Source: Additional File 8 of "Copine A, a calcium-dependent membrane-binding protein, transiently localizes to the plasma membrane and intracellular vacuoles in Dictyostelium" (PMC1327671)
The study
The authors identify copine genes in the amoeba Dictyostelium discoideum and study one protein, CpnA. Copines from other organisms are known as soluble proteins that can bind phospholipids when calcium is present. The authors ask where GFP-tagged CpnA is in live, disrupted and fixed cells.

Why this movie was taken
It is the control in a live-cell disruption assay. Wildtype (NC4A2) cells expressing GFP alone, with no copine attached, were placed in water in a glass-bottom dish and scanned by confocal microscope with the argon laser at full power (100% transmittance). Water and strong light are used to promote rupture of the plasma membrane. Companion movies show GFP-CpnA cells in water, and in water with 2 mM EGTA, which chelates calcium. Single panel, greyscale; brightness is GFP fluorescence. 60× water-dipping objective; one image every 2.5 s, 88 frames (about 3.6 min if none are missing). No printed clock or scale bar.

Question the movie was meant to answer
Where is untagged GFP in each cell during this treatment, and does its distribution or brightness change over time?

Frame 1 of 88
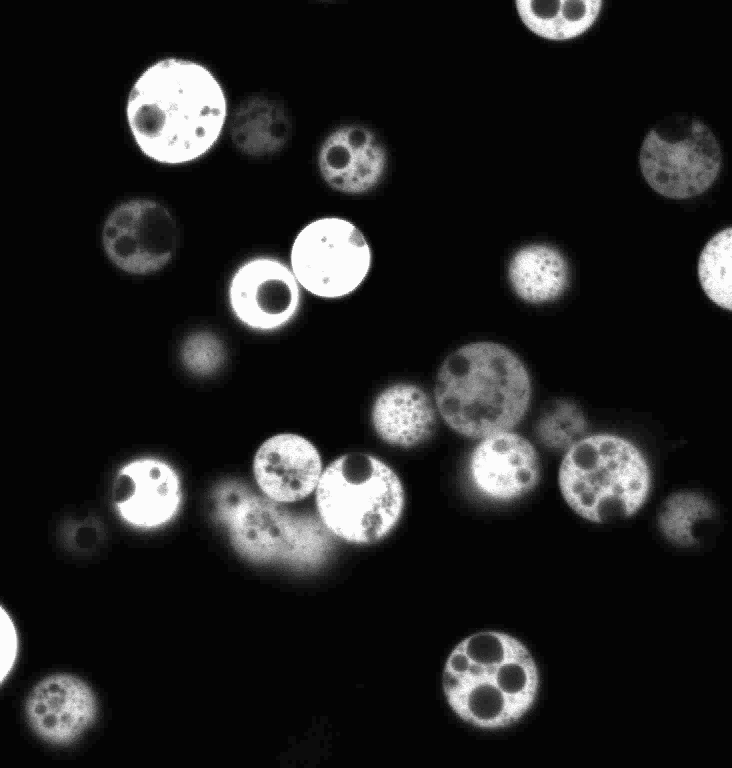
These are Dictyostelium amoebae expressing GFP alone, a small soluble protein with no lipid-binding domain, so it should diffuse through the cytosol and, as known from other work, the nucleus. It therefore fills the cell body and is shut out of membrane-bound compartments: the dark round holes are vacuoles, probably a mix of endosomes and contractile vacuole bladders, which this label cannot tell apart. In no cell does GFP mark a rim at the plasma membrane or around a vacuole, though the brightest cells are saturated and could hide a faint one.

A crawling amoeba is irregular, with pseudopods. Here every cell is rounded, as expected when water enters down the osmotic gradient. Amoebae normally expel that water through the contractile vacuole; the large vacuoles in several cells may reflect this load. Most outlines are smooth and the cytosol still holds its GFP, so most plasma membranes appear intact. Brightness varies greatly between cells, probably from uneven expression and focal depth, although a dim cell could already have leaked.

The experiment asks what happens as water and intense light break the membrane. Rupture should let external calcium in and cytosol out; GFP without a copine should simply escape, rather than move to membranes.

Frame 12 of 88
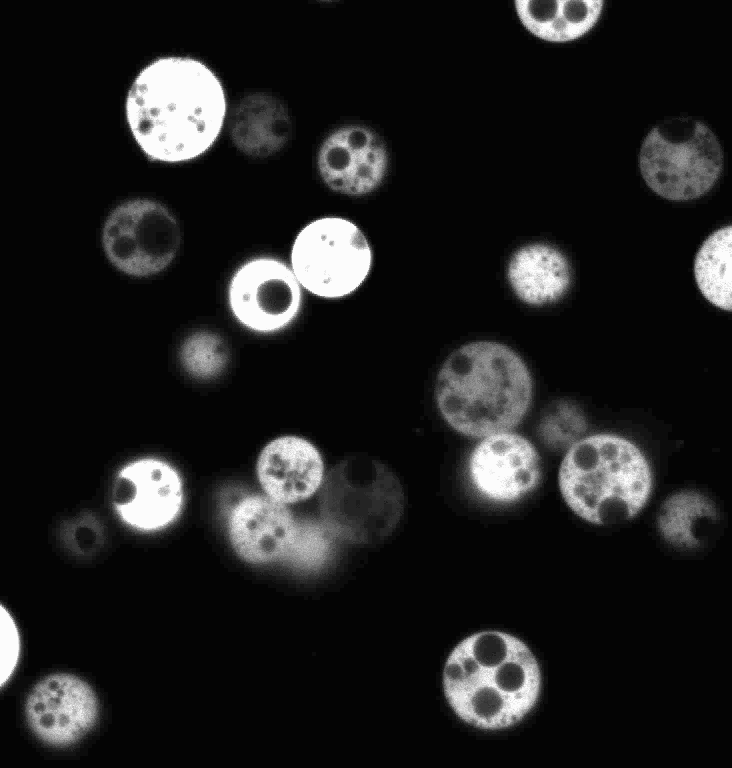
Two amoebae have burst, and their GFP has escaped into the water. The cell packed with small vacuoles beside the large dim cell lost nearly all its signal within one 2.5 s interval, leaving a faint ghost that soon vanished. A few frames later its bright, larger neighbour emptied within about 5 s. Photobleaching would dim all the scanned cells gradually; here the neighbours stay bright, so sudden loss of plasma membrane integrity fits best.

The second ghost keeps its round outline and its large vacuole still excludes the residual GFP, so the cytosol probably leaked through a breach while much of the cell body held together. No rim marks its plasma membrane or vacuole, and saturation no longer hides one: untagged GFP leaves rather than binding membranes.

Several surviving cells have swollen slightly, consistent with continued water entry. In the brightest cell, a large vacuole shrank from view, perhaps a contractile vacuole discharging, though it could have left the focal plane.

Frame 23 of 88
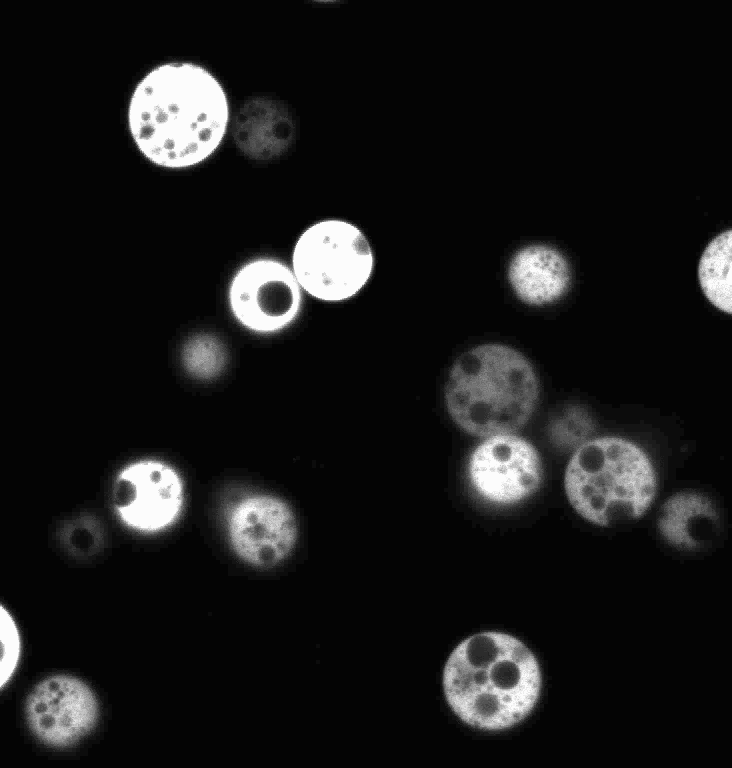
Rupture is spreading through the population, mostly one cell at a time: six more amoebae emptied in about 27 s, each losing nearly all its GFP within 2.5-5 s. They include dim and bright cells, with large vacuoles or many small ones, so each plasma membrane probably fails at its own threshold. Brightness does not sort them: a saturated cell has already burst while other saturated cells survive, so the order of failure says little about GFP-sensitised light damage. One amoeba stays filled after two of the cells touching it burst, so contact with a ruptured cell is not enough to cause rupture.

The emptied cell with one very large vacuole briefly left a faint crescent: residual GFP still lay outside the vacuole, with no bright rim on its membrane. Free GFP again simply leaves.

In survivors, GFP remains diffuse. In the large multivacuolated cell near the bottom, small vacuoles left view and two large ones moved closer together, so its contents remain mobile, though focus may contribute. In the current frame, two members of one cluster, the large dim cell and a multivacuolated cell, shift the same way by about 5% of a cell diameter, and the second has begun to dim. Something has disturbed the cluster, and leakage has probably started there.

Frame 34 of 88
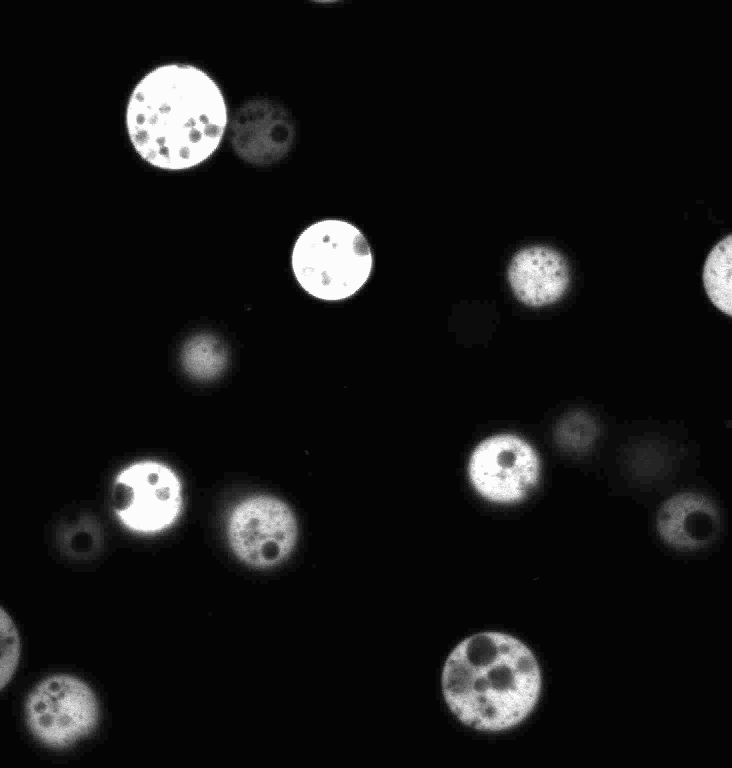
Four more amoebae lose plasma membrane integrity. The large dim cell and the multivacuolated cell that shifted with it fail together, both emptying within about 5 s. In the same few seconds, the glow of an out-of-focus cell beneath the bright cell of that cluster disappears, so probably three neighbours failed almost at once, as if one disturbance had loaded them all. The bright cell wedged between them stays filled, so each membrane's own resistance still matters.

Later the saturated cell with one large vacuole begins to leak, with a faint haze beside it, then drops to a faint ghost in about 5 s. As its GFP drains, the cytosol dims throughout with no rim at the plasma membrane or vacuole, and the ghost's vacuole still excludes GFP. Its vacuolar membrane therefore probably outlasted the plasma membrane, and untagged GFP again simply escapes. Its touching partner stays filled. The cell cut off by the left edge has dimmed sharply while keeping its outline, probably caught mid-leak.

Most survivors hold their GFP evenly, so bleaching is modest. Vacuoles in the large bottom cell continue to rearrange, possibly moving through the focal plane.

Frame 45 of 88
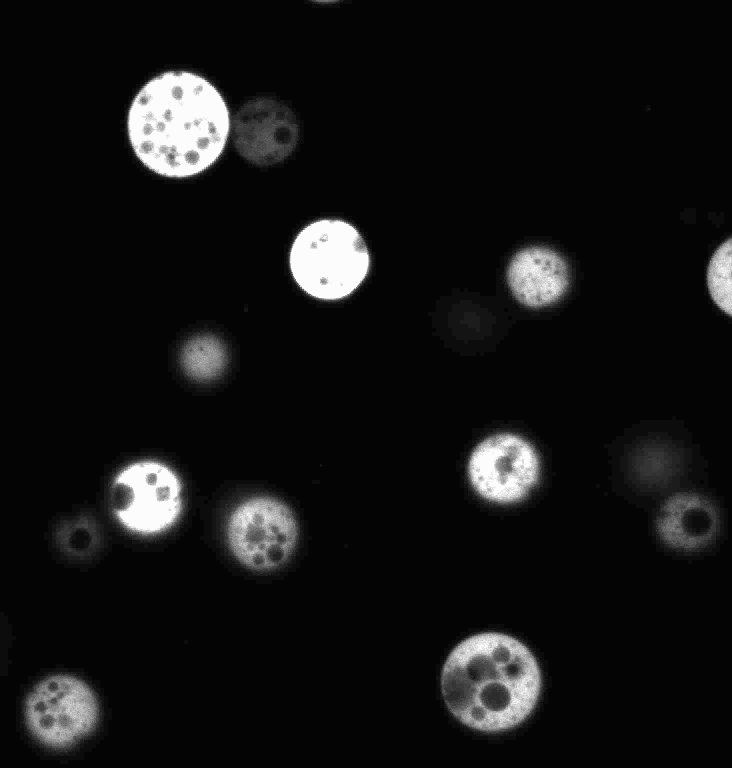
Rupture has slowed: only one further amoeba fails in about 27 s. The cell cut off by the left edge, suspected of being mid-leak, keeps draining to a faint trace, taking about 15 s in all against about 5 s for most cells. A smaller breach could explain the slower leak, but it never reseals. In other work, small laser wounds in Dictyostelium close within 2-4 s when calcium is present outside, and cells rupture without it [PMC5964096]; here the breach is probably too large or the water too poor in calcium. The dim cell beside the bright cell right of centre first fades slowly, then loses its remaining GFP within about 5 s. The slow fade could be focus drift or slow leakage; the sudden end fits rupture. Survivors stay evenly filled and barely change in brightness or diameter, so they may tolerate the stress better or be balancing water entry.

The large vacuolated cell near the bottom shows possible water handling. A large vacuole pressed against its plasma membrane rounds up, then vanishes within 5 s, leaving smaller vacuoles nearby. This fits contractile vacuole discharge, but movement out of focus remains possible. Its cytosol keeps its GFP, so the plasma membrane holds. Untagged GFP forms no visible rim on its vacuoles.

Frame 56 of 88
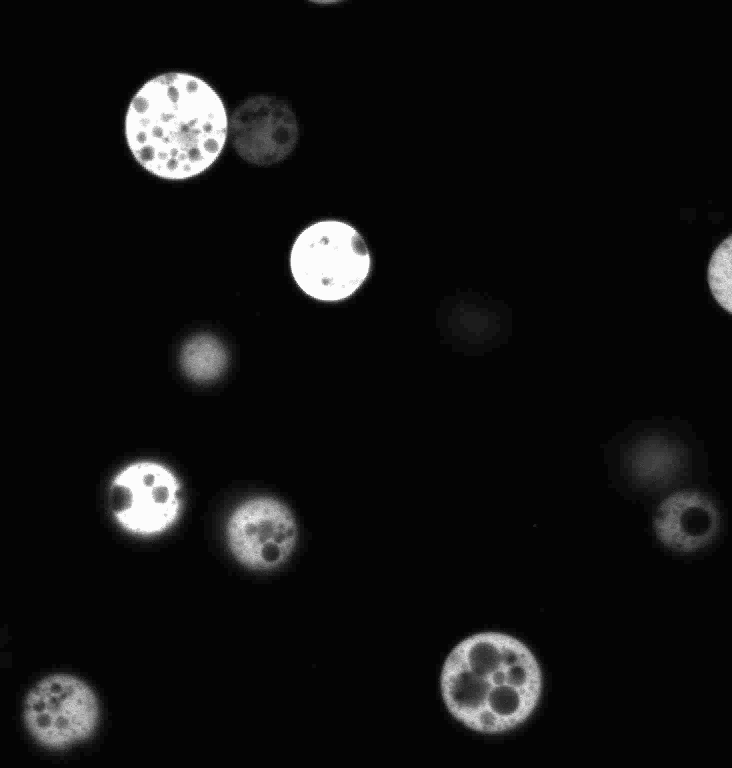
Three more amoebae lose plasma membrane integrity in about 27 s, so rupture continues at a low rate. The two brighter ones, both right of centre, held their GFP almost steadily beforehand, then dimmed throughout and vanished, each within about 5 s. Their stable brightness and size therefore did not show lasting tolerance, as I suggested last time. Failure looks abrupt, without obvious prior swelling or slow leakage.

Partway through, both cells keep their round outlines and their vacuoles still exclude the residual GFP, with no bright rim on plasma membrane or vacuole. The dim vacuolated cell beside the bright cell at left holds its faint signal steadily and then loses it within about 5 s. That is as sudden as in the bright cells, so it probably ruptured rather than drifting out of focus.

In the large bottom cell, the vacuole pressed against the plasma membrane becomes darker and better defined, and a large vacuole reappears near where one vanished earlier. Several vacuoles in the large bright cell at upper left also look bigger. Vacuoles may be filling with incoming water, or moving into focus. Both cells retain GFP in their cytosol, so their plasma membranes hold.

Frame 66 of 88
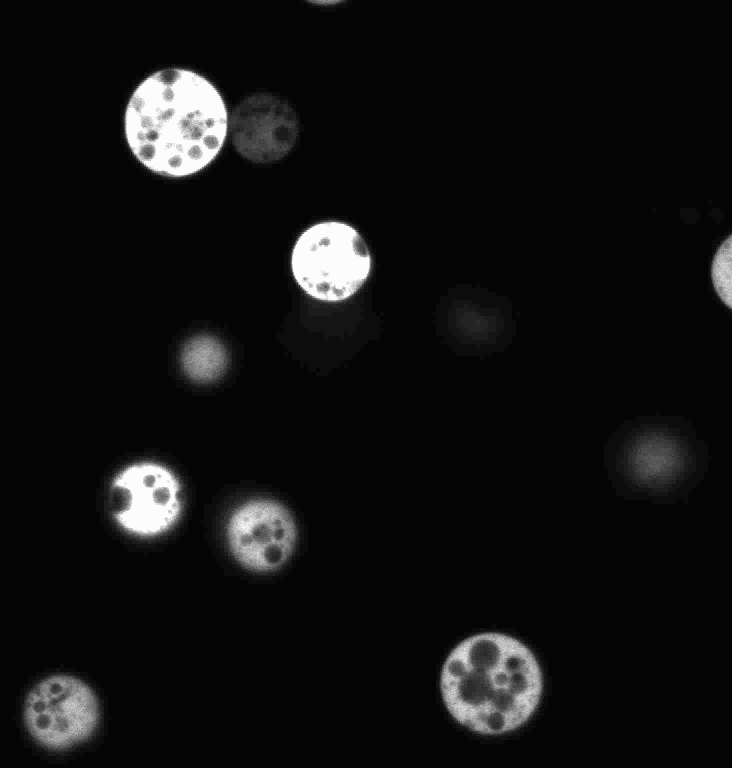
One more amoeba loses plasma membrane integrity: the cell with a single large vacuole near the right edge drains most of its GFP within about 5 s. While it fades, its vacuole still excludes the residual GFP and no bright rim appears. The out-of-focus cell touching it keeps its signal, again showing that contact with a ruptured cell is not enough to cause rupture.

The saturated cell near the centre may now be starting to fail. In the current frame a faint haze first appears in the water on one side of it, and small vacuoles gather along that same side. Probably GFP is escaping through a local breach, with cytoplasm drawn toward it; saturation would hide an early loss from the cell body. A bleb or an out-of-focus cell could also explain the haze.

Other survivors hold their GFP diffusely. In the large bottom cell, one big vacuole blurs, sharpens and blurs again within about 10 s, so it is probably moving through the focal plane rather than discharging.

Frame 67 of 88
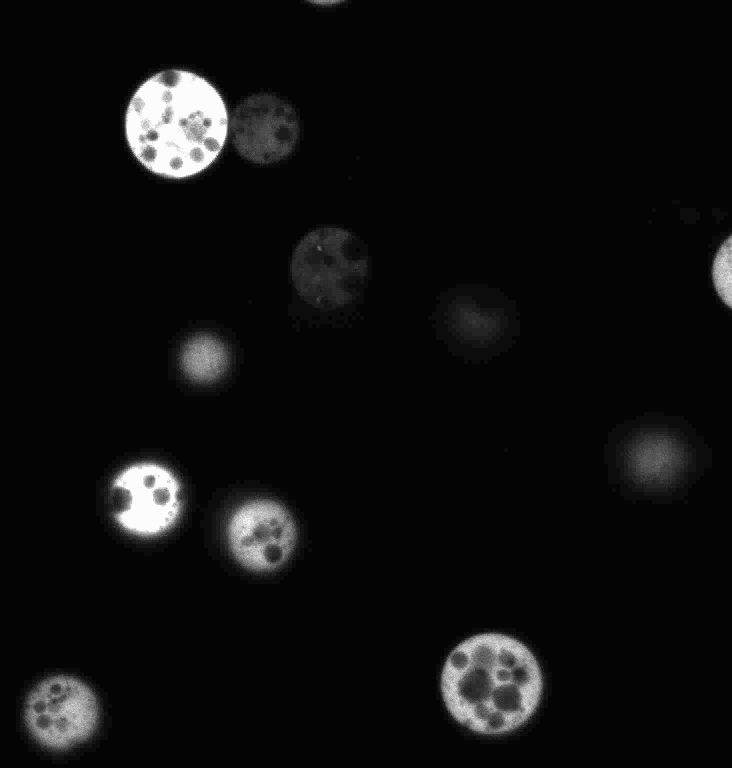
The saturated amoeba near the centre has burst, so the haze in the previous frame was most likely its escaping GFP. Within one 2.5 s interval it falls to a faint ghost, and only a trace of haze remains beside it. Small, unbound GFP diffuses quickly, so a breach could empty a cell and the plume disperse in this time. The one-sided haze suggests a local breach on that side, though rupture partway through the scan could give the same pattern.

The ghost stays nearly round, shifts slightly toward the haze, and its large vacuole still excludes the residual GFP, so much of the cell body outlasts the leak. No rim marks the plasma membrane or vacuole, now without saturation to hide one. Two tiny bright specks remain, perhaps trapped GFP or autofluorescent material.

The other survivors keep their cytosolic GFP. In the large bottom cell one big vacuole fades while another becomes clearer, probably as they move through focus.

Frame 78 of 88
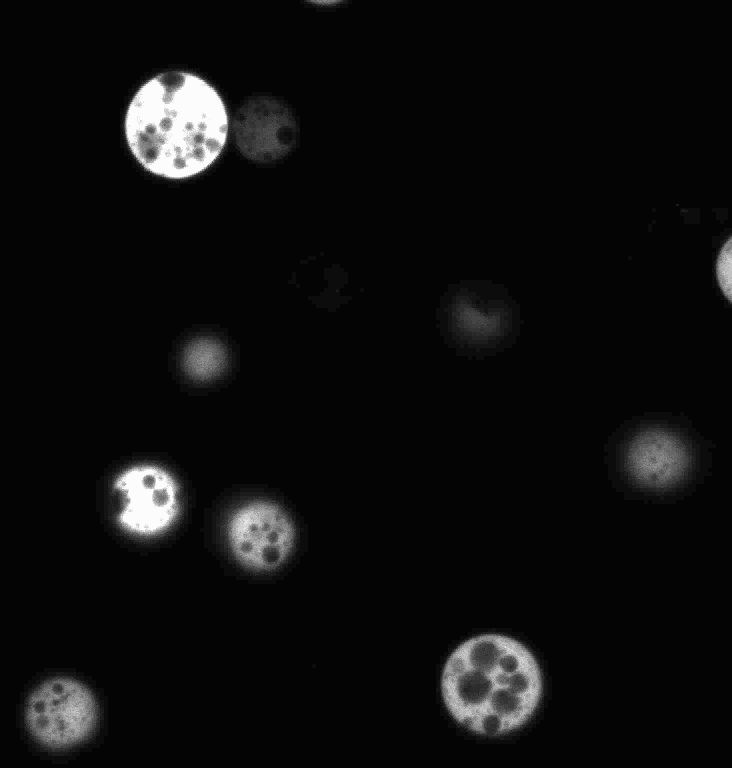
No further amoeba visibly loses plasma membrane integrity in these 27 s, and the remaining cells keep GFP throughout their cytosol. An earlier gap between failures was nearly as long, and few cells are left, so this could be chance or greater resistance; earlier cells looked just as steady before bursting.

The burst central amoeba finishes emptying: its even residual signal drops to a barely detectable trace within about 5 s, then hardly changes. Nearly all its GFP was therefore free to leave. The remnant is patchy with a weak, broken arc, probably trapped protein or autofluorescent material, and too faint to show membrane binding.

In survivors, vacuoles keep moving. The one against the edge of the large bright cell at upper left widens, and in the large bottom cell one vacuole becomes larger and darker while another shrinks. Water uptake or vacuole fusion could contribute, but the blurred cell at right brightens and reveals small vacuoles, so focus is shifting relative to at least some cells.

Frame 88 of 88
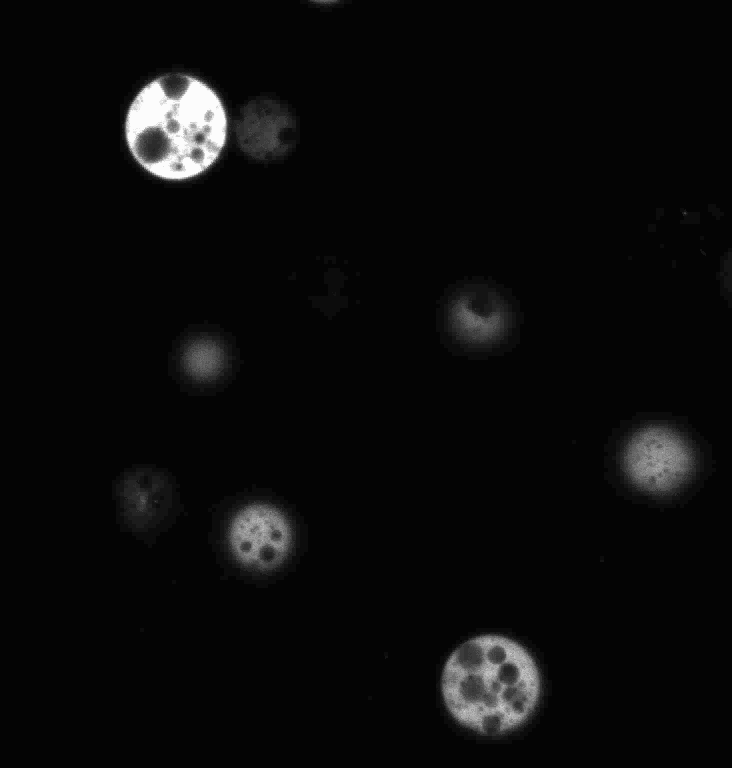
Rupture resumes, so the pause in the last note was probably chance: three more amoebae lose plasma membrane integrity in about 25 s. The vacuolated cell at the bottom left holds its GFP almost steadily, then drops to a faint ghost and is gone within about 5-7 s. Near the end, the saturated cell at left and the cell cut off by the right edge both empty within the same 5 s. They are far apart, so the coincidence need not mean a shared trigger. As the saturated cell drains, haze spreads toward its neighbour, and the glow of an out-of-focus cell lying between them also disappears, so that cell probably failed too. The saturated cell's ghost has small bright specks, and at least one vacuole still excludes the residual GFP, with no rim.

In the large bright cell at upper left, a cluster of small vacuoles gives way to one large, growing vacuole while the cell does not swell. Fusion and water filling probably contribute, though several survivors dim and look slightly smaller together, so focus is also shifting.

To the end, untagged GFP stays cytosolic in intact cells and is lost abruptly on rupture, without visible membrane recruitment. This is the baseline for judging GFP-CpnA.

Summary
Untagged GFP is a small soluble protein that stays in an amoeba only while its plasma membrane is intact. In water, osmosis drives water into these rounded cells, while intense light adds stress. From the start (0 s), GFP filled the cytosol and was shut out of vacuoles. Plasma membranes then failed, mostly cell by cell: two bursts by about 28 s, six more by 55 s and four more by 83 s, including two in one cluster that failed together at about 55-60 s. Failures then slowed but continued: the saturated central cell emptied at 165 s, none visibly failed from there to 193 s, and three more had failed by 218 s. By then at least 21 of roughly 27 cells had lost their signal.

Most cells emptied within 2.5–7.5 s, often leaving a round ghost whose vacuoles still excluded residual GFP; one leaked for about 15 s. None visibly resealed. Survivors stayed filled while their vacuoles moved and changed size, probably partly through contractile vacuole activity. Two other cells drifted into focus late.

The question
Untagged GFP is diffuse in the cytosol of intact cells and excluded from vacuoles (frames 1, 23, 56). Its distribution does not shift to membranes; its brightness falls abruptly when a cell ruptures, and otherwise drifts down more slowly, modestly in most cells. Frame 67 is clearest: the central cell, saturated in frame 66, is a dim, even ghost with a dark vacuole and no rim. By frame 88 only traces remain there, and the saturated cell at left has become a rimless ghost. The companion movies show what a positive result looks like: emptied GFP-CpnA cells in water keep bright rims on the plasma membrane and vacuoles, while those in EGTA empty without visible rims, as here.

The movie answers the question clearly for visible redistribution. It answers only partly for slow brightness change, because bleaching, focus and saturation interfere. Rupture is inferred from GFP loss, and nuclei are not identifiable.

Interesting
1. Vacuoles still exclude residual GFP in ghosts (frame 67). Their membranes probably outlast the plasma membrane, perhaps because osmotic load or light acts mainly at the surface. Moderately confident. Test: load endosomes with dextran, label contractile vacuoles with a red membrane marker, and add a membrane-impermeant dye to time rupture.

2. Cells fail abruptly and at very different times, without obvious prior swelling, and their starting brightness does not predict when, though saturation limits that comparison. Touching neighbours often survive, but at frames 23–25 two clustered cells and probably a hidden third failed together after the two visible ones shifted. Each cell may have its own threshold, set by membrane reserve, pump capacity or light sensitivity, with local disturbance sometimes triggering several. Confident about the spread, unsure of the cause. Test: vary laser power and osmolarity separately, and compare isolated with touching cells at unsaturated exposure.

3. In the long-surviving bright cell at upper left, a cluster of small vacuoles gives way to one large one while the cell does not swell (frames 78–88). Fusion and water filling could buffer the cytosol against swelling. Tentative, because focus shifts. Test: z-stacks with a contractile vacuole marker, in water and in isosmotic medium.

